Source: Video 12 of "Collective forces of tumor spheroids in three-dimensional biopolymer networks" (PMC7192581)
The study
The authors develop a method to measure the forces that multicellular tumor spheroids and patient-derived tumor samples exert on a surrounding 3D collagen gel. They track marker beads in the gel and compare their displacements with simulations of a nonlinear material.

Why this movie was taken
It shows a spheroid made from 4000 primary Luminal B breast cancer cells (patient-derived mesenchymal cells), one of several cell types whose force time courses are compared. The spheroid is embedded in 1.2 mg/ml collagen containing 4 µm silica beads as position markers; the gel was left to polymerise for 1 h before imaging. Single brightfield view of the equatorial plane, 4x objective, no fluorescent label and no drug treatment. The clock (HH:MM:SS, upper left) runs from 00:00:00 to 23:50:00; the frame count suggests about 10 min between distinct images, and some frames are repeats. Scale bar 200 µm.

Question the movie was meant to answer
Does the spheroid move the surrounding bead-marked collagen over about a day, and if so in which directions and with what time course?

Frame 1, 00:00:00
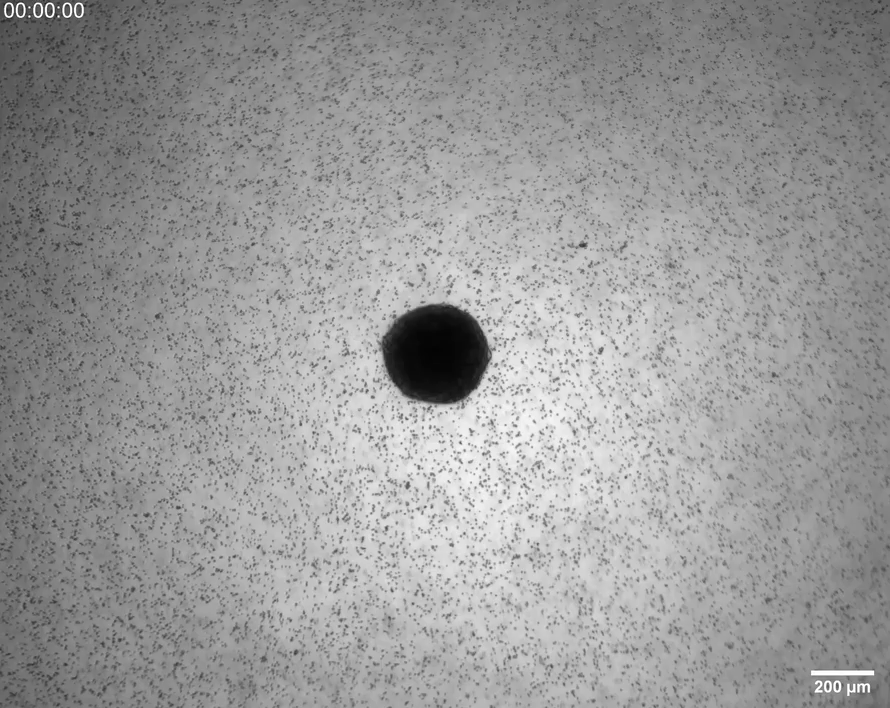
About 4000 patient-derived breast cancer cells have compacted into one spheroid, held together by cell-cell contacts and embedded in a fibrous collagen network. Mesenchymal cells like these typically grip collagen through integrins and pull on it with actomyosin. If the surface cells pull together, the forces add up to a roughly radial inward traction. Collagen fibres buckle under compression and stiffen when stretched, so in such gels pulling forces reach far from their source. The silica beads are passive and locked in the mesh, so their displacement will report how far the matrix moves, and the simulations turn that into force. Inward bead motion would mean contraction; outward motion would mean pushing, for example by growth or swelling.

At the start, the spheroid is compact and nearly round, about 330 µm across, and too dense for light to pass through its core. Its rim is mostly smooth, with only a small cell-sized bulge on one flank and a slight point on the opposite one; no invasive strands extend into the gel. The beads lie scattered right up to the surface, with no obvious radial alignment or crowding. This serves as the reference state, though any pulling during the hour of polymerisation would already be built into it.

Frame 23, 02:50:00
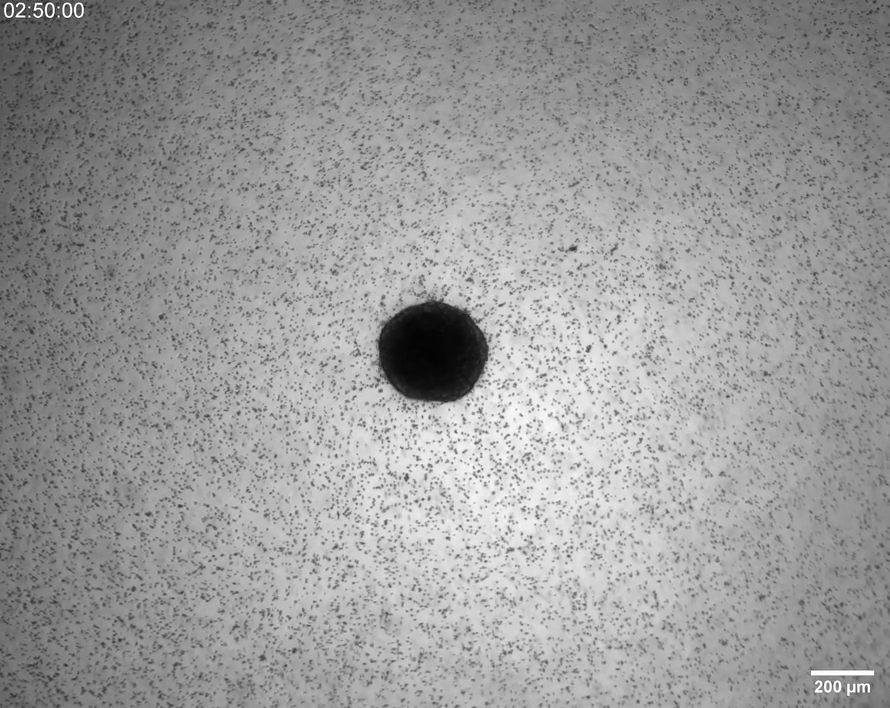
The spheroid has begun to pull the collagen inward from every side. Averaged around its circumference, beads that started 350 to 480 µm from its centre have moved about 32 µm toward it, and beads 700 to 960 µm away nearly 20 µm. Motion that converges on the spheroid and weakens with distance is what a contractile source in a fibre network should produce. Two clumps on one flank and one below agree, coming 20 to 26 µm closer. The spheroid's own shift of about 14 µm is mostly drift, since the distant gel moves about 9 µm the same way. Inward motion starts within 40 minutes and runs fastest, at about 14 µm/h, over the next hour, probably as surface cells engage fibres and actomyosin tension builds.

The spheroid's outline widens slightly, so shrinkage of the whole cell mass does not explain the inward motion, and growth would push beads outward. More likely, cells at the surface reach out, grip fibres and reel them in. In support, the rim turns angular by about an hour and then rounds again, while short fuzzy projections and crowded beads appear on its upper side. Whether these are protrusions or gathered matrix is unresolved here; no long invasive strands are visible yet.

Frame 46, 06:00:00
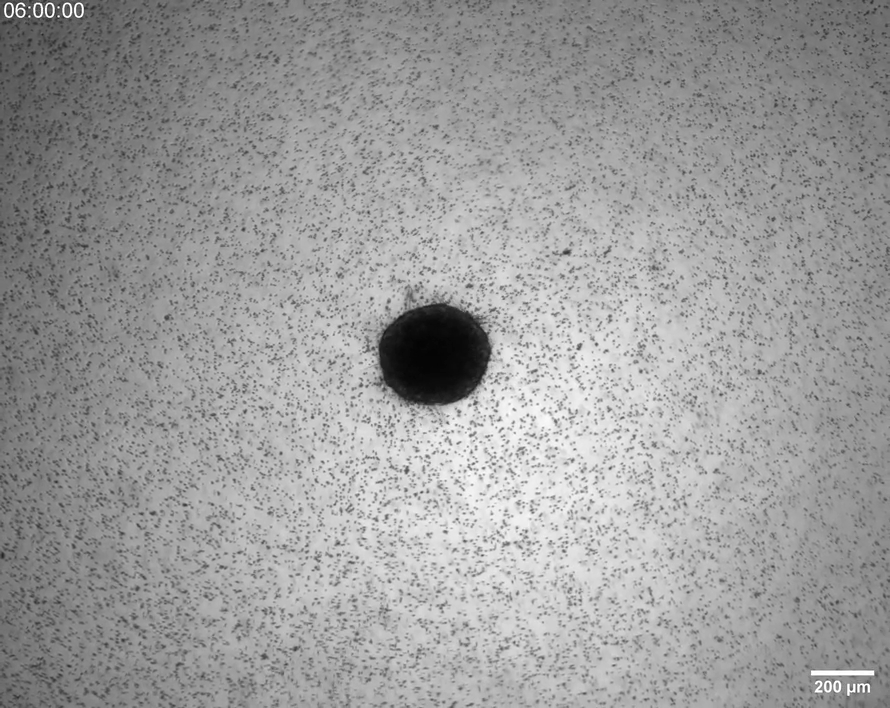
The spheroid keeps contracting the collagen on all sides, though already more slowly. Beads that started 350 to 480 µm away come another 25 µm inward in about three hours, against 32 µm before, and the pace falls from about 10 to 6.5 µm/h. Fibres that stiffen as they stretch could resist the pull more, or the first slack in the network may have been taken up. There is no plateau yet. The three clumps come 22 to 34 µm closer, partly because the spheroid shifts about 9 µm, downward and toward the flank clumps. The distant gel does not share that shift, so slightly uneven traction explains it better than drift.

The surface cells now appear to engage the matrix around much more of the rim. Fine radial spikes emerge on both flanks and underneath, and the upper tuft lengthens to about 60 µm. Their radial orientation fits cell protrusions gripping tensed collagen, though aligned fibre bundles would look similar without a label. The cell body grows by only a few per cent in outline, so the matrix is still being drawn in without any shrinkage of the spheroid.

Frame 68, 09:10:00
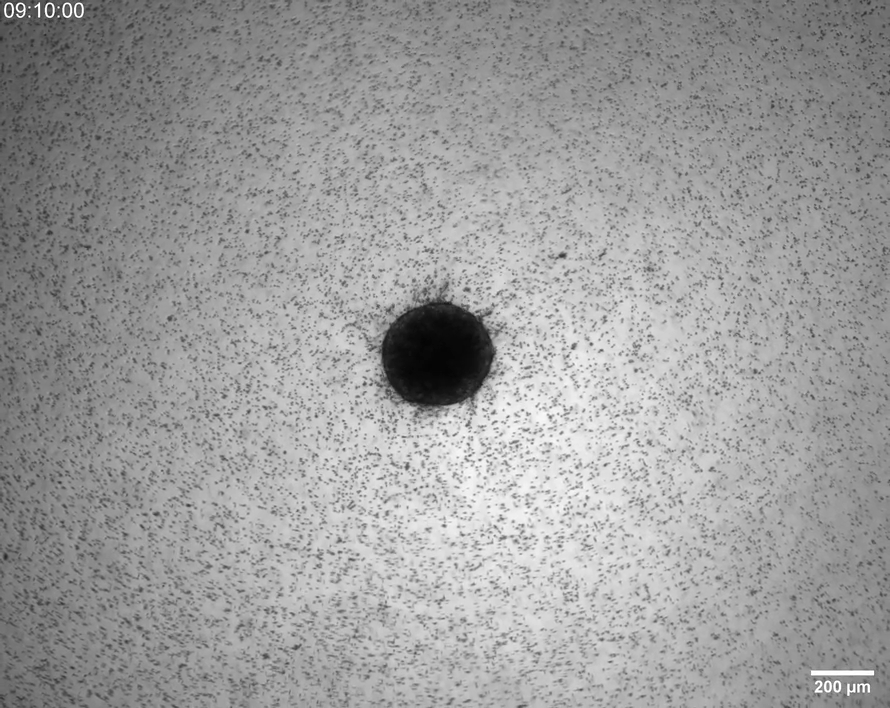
The surface cells keep hauling in the collagen from all sides, a little more slowly and with no plateau by nine hours: beads that started 350 to 480 µm away come another 20 µm inward. The two clumps on one flank, now about 440 and 510 µm from the spheroid's centre, come about 25 µm closer. About 10 µm of that is the spheroid shifting toward them; because clumps and spheroid move in opposite directions, uniform drift cannot explain the approach. The clump below closes by only about 10 µm, and the collagen on the opposite flank closes little, mainly because the spheroid moves away from that side. The collagen there still travels inward by 10 to 20 µm, so the pull remains all-round.

The contact zone also becomes denser. The upper tuft broadens into several radial spikes without reaching much beyond about 60 µm, while darker spikes and crowded beads thicken on both flanks and underneath. Probably more surface cells are extending protrusions and bundling fibres, strengthening their grip rather than travelling far. Some of this fringe could simply be gathered matrix. The spheroid becomes slightly taller and rounder rather than smaller, so its rim appears to transmit force without the whole mass shrinking.

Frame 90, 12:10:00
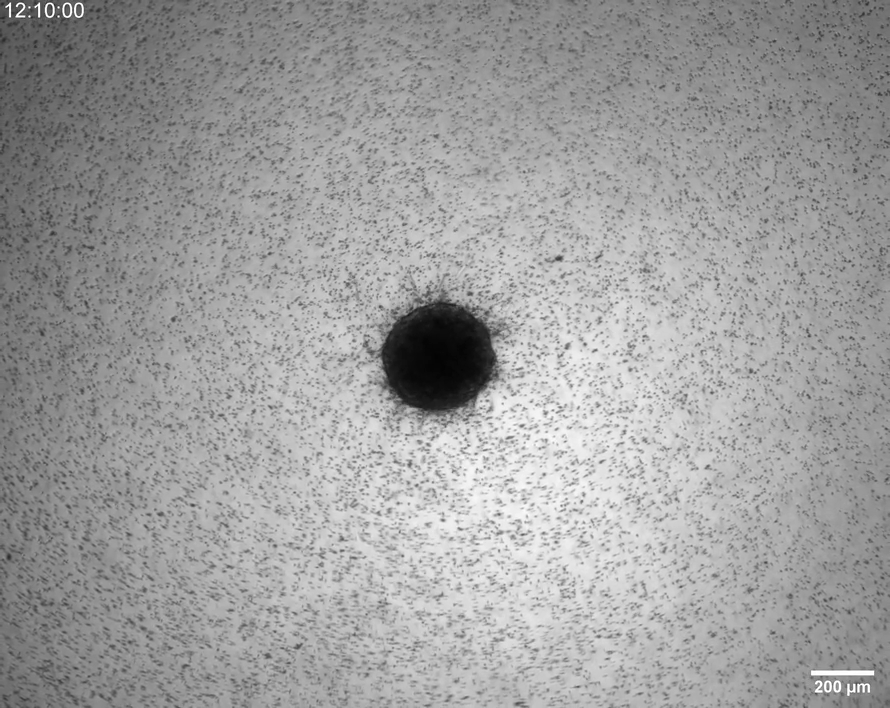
The spheroid is still contracting the gel, more slowly again, while its surface cells now appear to reach farther out. Beads that started 350 to 480 µm away come about 16 µm inward, against 20 µm in the previous interval, and they do so on every side. Stiffened fibres may be resisting the pull more, but there is no plateau. The two flank clumps come about 12 and 23 µm closer to the centre. The clump below closes by nearly 20 µm, about half of it because the spheroid's centre moves down toward it.

On the upper side, thin radial spikes have replaced the compact tuft since about 10:40 and fan out to roughly 80 to 100 µm. They probably represent long protrusions, or the first elongated cells following fibres aligned by traction; without a label, bundled collagen remains possible. No cell body has clearly detached.

The spheroid also becomes taller, mainly by its lower edge moving outward about 15 µm. Spreading surface cells, flattening or growth could explain this, yet the collagen keeps moving inward all round, so pulling still dominates.

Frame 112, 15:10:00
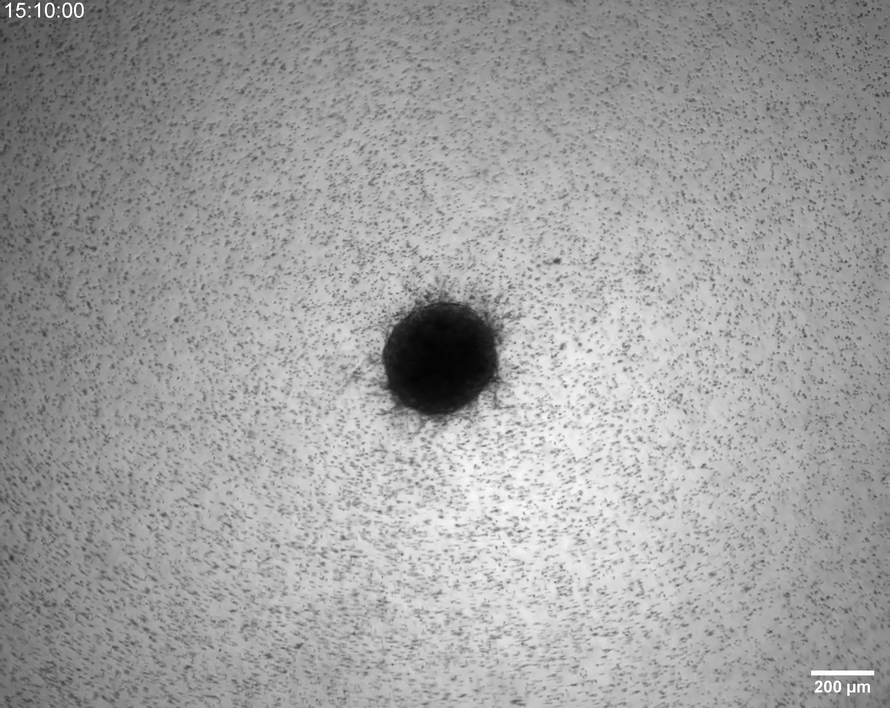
The spheroid is still contracting the gel after 15 hours, but the slowing continues: beads that started 350 to 480 µm away come about 10 µm inward, against 16 µm in the previous three hours. There is no plateau. The two flank clumps come about 12 and 22 µm closer to its centre and the clump below about 10 µm, so the landmarks agree on direction even though each moves at its own pace.

The surface cells are remodelling their grip as they pull. Above, the long thin spikes shorten or disappear and a denser, shorter fringe replaces them, while new spikes grow on the opposite flank, one to roughly 100 µm, and along the lower rim. Such turnover within hours favours cell protrusions extending and retracting over stable collagen bundles, and weakens the earlier idea that cells were already migrating out above, although spikes could also leave the focal plane. No cell clearly detaches.

The lower edge advances another 10 to 15 µm, making the spheroid as tall as it is wide. Surface cells may be spreading into the gel there, which would add little far-field pull; slow growth or flattening is also possible.

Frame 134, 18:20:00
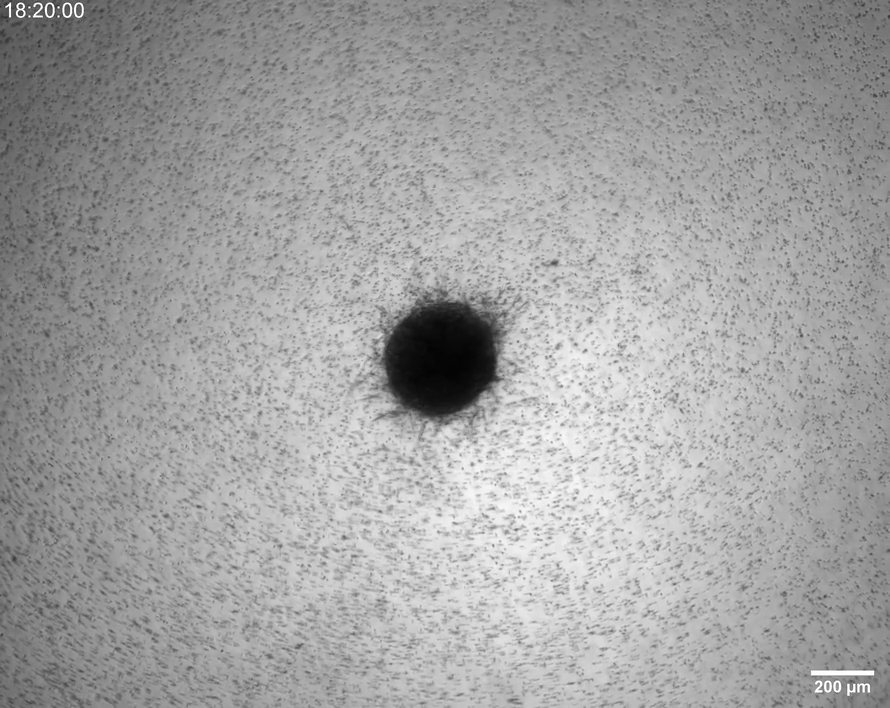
The spheroid still pulls the collagen inward, but it now adds little per hour. Beads that started 350 to 480 µm away come only about 7 µm inward in just over three hours, roughly 2 µm/h, against 10 µm in the interval before. The farther flank clump comes about 12 µm closer to the centre and the nearer one about 16 µm, while the clump below hardly moves. Stiffening of already stretched fibres or levelling actomyosin tension could explain the slowing.

Surface cells meanwhile reach out farther and in more directions. On the clump-facing upper shoulder, spikes build into a dense fan extending to about 150 µm, and new radial spikes along the lower rim reach about 80 to 90 µm. The fan persists and lengthens over hours, so this side is extending rather than simply turning over. Elongated cells are probably beginning to invade along tensed fibres while staying attached, although bundled collagen could contribute. No cell clearly detaches. The main body keeps its size and its lower edge hardly advances, weakening the case for steady growth.

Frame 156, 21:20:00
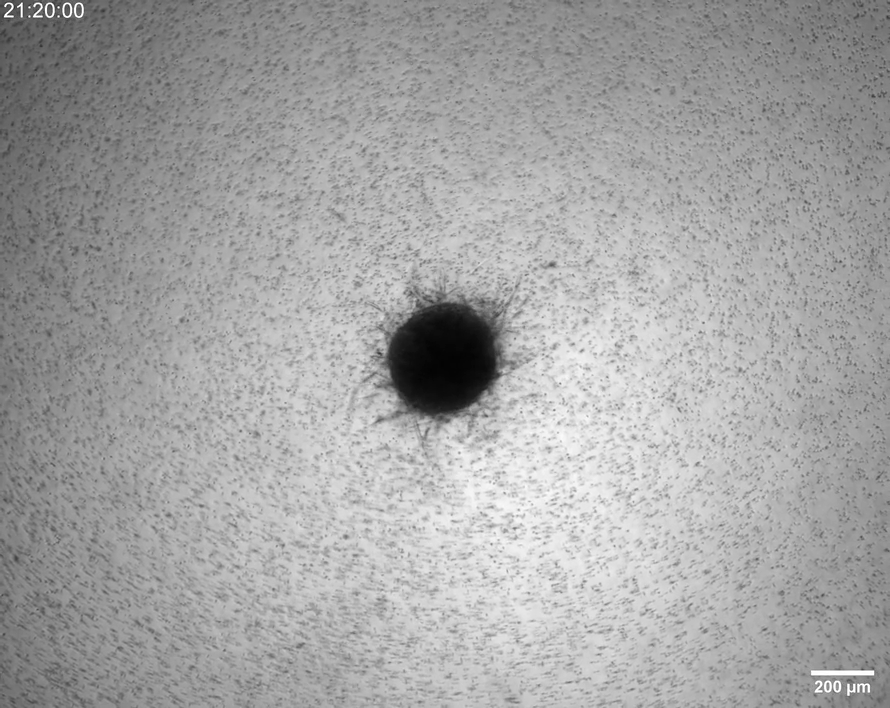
Surface cells are now probably invading as separate, elongated strands while the spheroid keeps pulling weakly. On the clump-facing shoulder, the dense fan sharpens into thin, straight strands, the longest reaching about 190 µm. Above, spikes stand out singly, and a branched strand below reaches roughly 140 µm. They lengthen over hours and keep a mostly radial course, which fits cells crawling along tension-aligned collagen. A curved strand near the lower opposite flank runs continuously back to a spike on the rim until about 19:40, then the join fades. It is therefore more likely a long, bending strand partly out of focus than a detached cell.

The main body narrows by about 10 µm, further weakening the case for growth. Cells leaving for the strands, or compaction of the mass, could explain this.

Beads that started 350 to 480 µm away come about 7 µm inward in three hours, the same slow pace as in the previous interval. The far clump comes about 14 µm closer to the centre, partly because the spheroid shifts slightly toward it. Contraction therefore persists at a low rate, without a plateau, even as cells spread outward.

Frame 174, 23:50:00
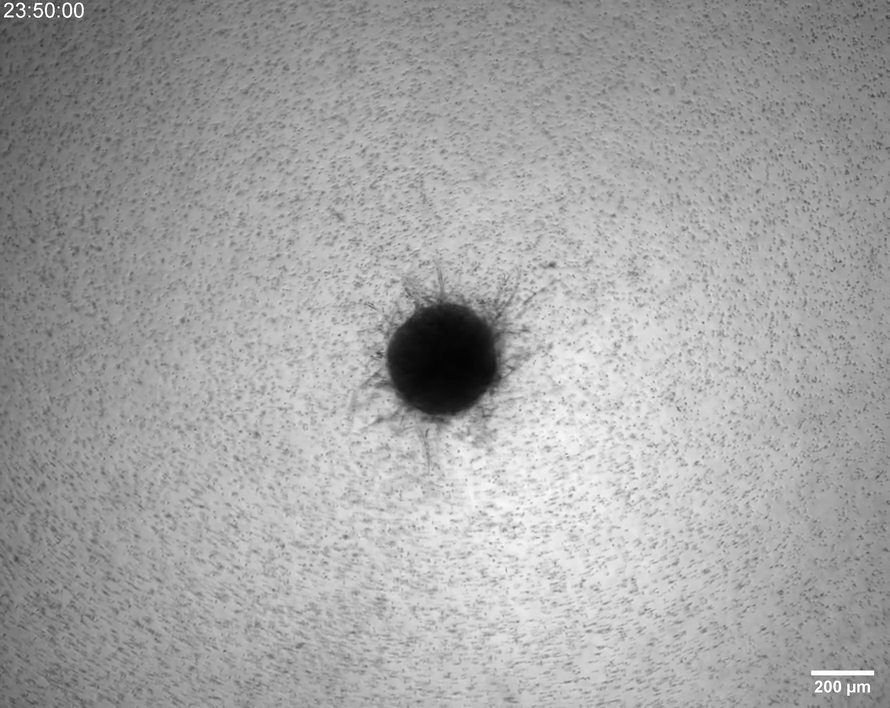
The spheroid has almost stopped drawing the collagen in, while its surface cells keep pushing outward. Beads that started 350 to 480 µm away move only about 1 µm inward in 2.5 h, and in the last hour the average around the spheroid is essentially zero, out to nearly 1 mm. The gel does not recoil either. New pull is probably balanced by the strained matrix, although fibres that have rearranged permanently would also fail to spring back. This is a plateau in motion, but too short to show that it lasts.

A single strand above the spheroid lengthens from about 110 to 140 µm. One below reaches about 190 µm, from roughly 140 µm, with most of that gain in the last hour or so. Such uneven but radial advance fits elongated cells crawling along tensed fibres, probably still attached; a strand moving into focus could add to it. On the clump-facing shoulder the strands spread apart and the longest reaches about 200 µm. The curved strand near the lower flank stays put, so it does not behave like a migrating detached cell. The main body no longer narrows.

Over the day, then, the recorded matrix motion was inward on all sides: fastest in the first hours and progressively slower.

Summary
Roughly 4000 patient-derived breast cancer cells act as one contractile body. Surface cells probably grip collagen through integrins and pull with actomyosin, while strained fibres carry that tension far into the gel. In fibrosarcoma spheroids, beads likewise moved inward, and blocking myosin II or ROCK, or depleting β1 integrin, strongly reduced the motion (PMC4791242). At 00:00 the spheroid is smooth-rimmed. Collagen starts moving inward within 40 minutes, on every side, and by 06:00 fine radial spikes show surface cells probably engaging the matrix around much of the rim. By 23:50, collagen that began 350 to 480 µm from the centre has travelled about 118 µm inward, and collagen about 1.2 mm away still about 70 µm. Motion then stops without recoil, which suggests that the cells hold the gel under tension, or that its fibres have rearranged permanently.

Meanwhile the surface changes its behaviour. Spikes extend and shorten between about 09:00 and 15:00, a persistent fan grows by 18:20, and by 23:50 separate strands reach roughly 140 to 200 µm. These are probably elongated cells following tensed fibres, still attached. The main body never shrinks below its starting size, so surface pulling explains the inward motion better than shrinkage of the whole mass.

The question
Yes, the spheroid moves the collagen inward, in all directions. Collagen that began 350 to 480 µm away has moved about 57 µm by 06:00, 93 µm by 12:10, 110 µm by 18:20 and 118 µm by 23:50. The pace peaks near 14 µm/h between about 00:40 and 01:40, falls to about 5 µm/h by 12:10 and 2 µm/h by 18:20, and is near zero in the last hour; that hour is too short to prove a lasting plateau. The pull is nearly radial. It appears stronger on the clump-facing and lower clump-facing sides (about 130 µm, against 95 to 110 µm elsewhere), but part of that difference is a shared drift of 15 to 20 µm. The far flank clump, which approaches the spheroid centre from about 585 to 460 µm, agrees. Force still requires the material model: in a stiffening gel, slower motion need not mean that force has stopped rising.

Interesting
First, strands lengthen as inward motion slows (18:20 to 23:50). Cells may be shifting from hauling matrix to invading along it, or stiffened collagen may simply limit displacement. Fibrosarcoma spheroids also contract the gel before invading (PMC4791242). I am confident of the timing here, not of any causal link. Label actin and collagen, then compare myosin inhibition with blocked protrusion.

Second, the main body becomes larger in outline and more even: its vertical extent in the image rises from about 310 to 358 µm and its width from about 330 to 358 µm by 15:10, a gain of roughly 20 to 25% in projected area; it then narrows by about 10 µm. Surface spreading, growth or flattening could cause the rise, and cells leaving or compaction the fall. I am fairly sure of the shape change, unsure of its cause. Measure volume by 3D imaging and block proliferation.

Third, the fan on the clump-facing shoulder becomes denser than most of the rim, yet the collagen facing it moves in about 105 µm, no more than the all-round average. Stronger local pull is therefore not an obvious reason for it. Local cell differences or aligned collagen could favour invasion there, since spheroids invade preferentially along radially oriented fibres (PMC8887745); one focal plane makes this uncertain. Image fibres by reflection microscopy, map local traction in 3D, and test whether fan position follows alignment across many spheroids.

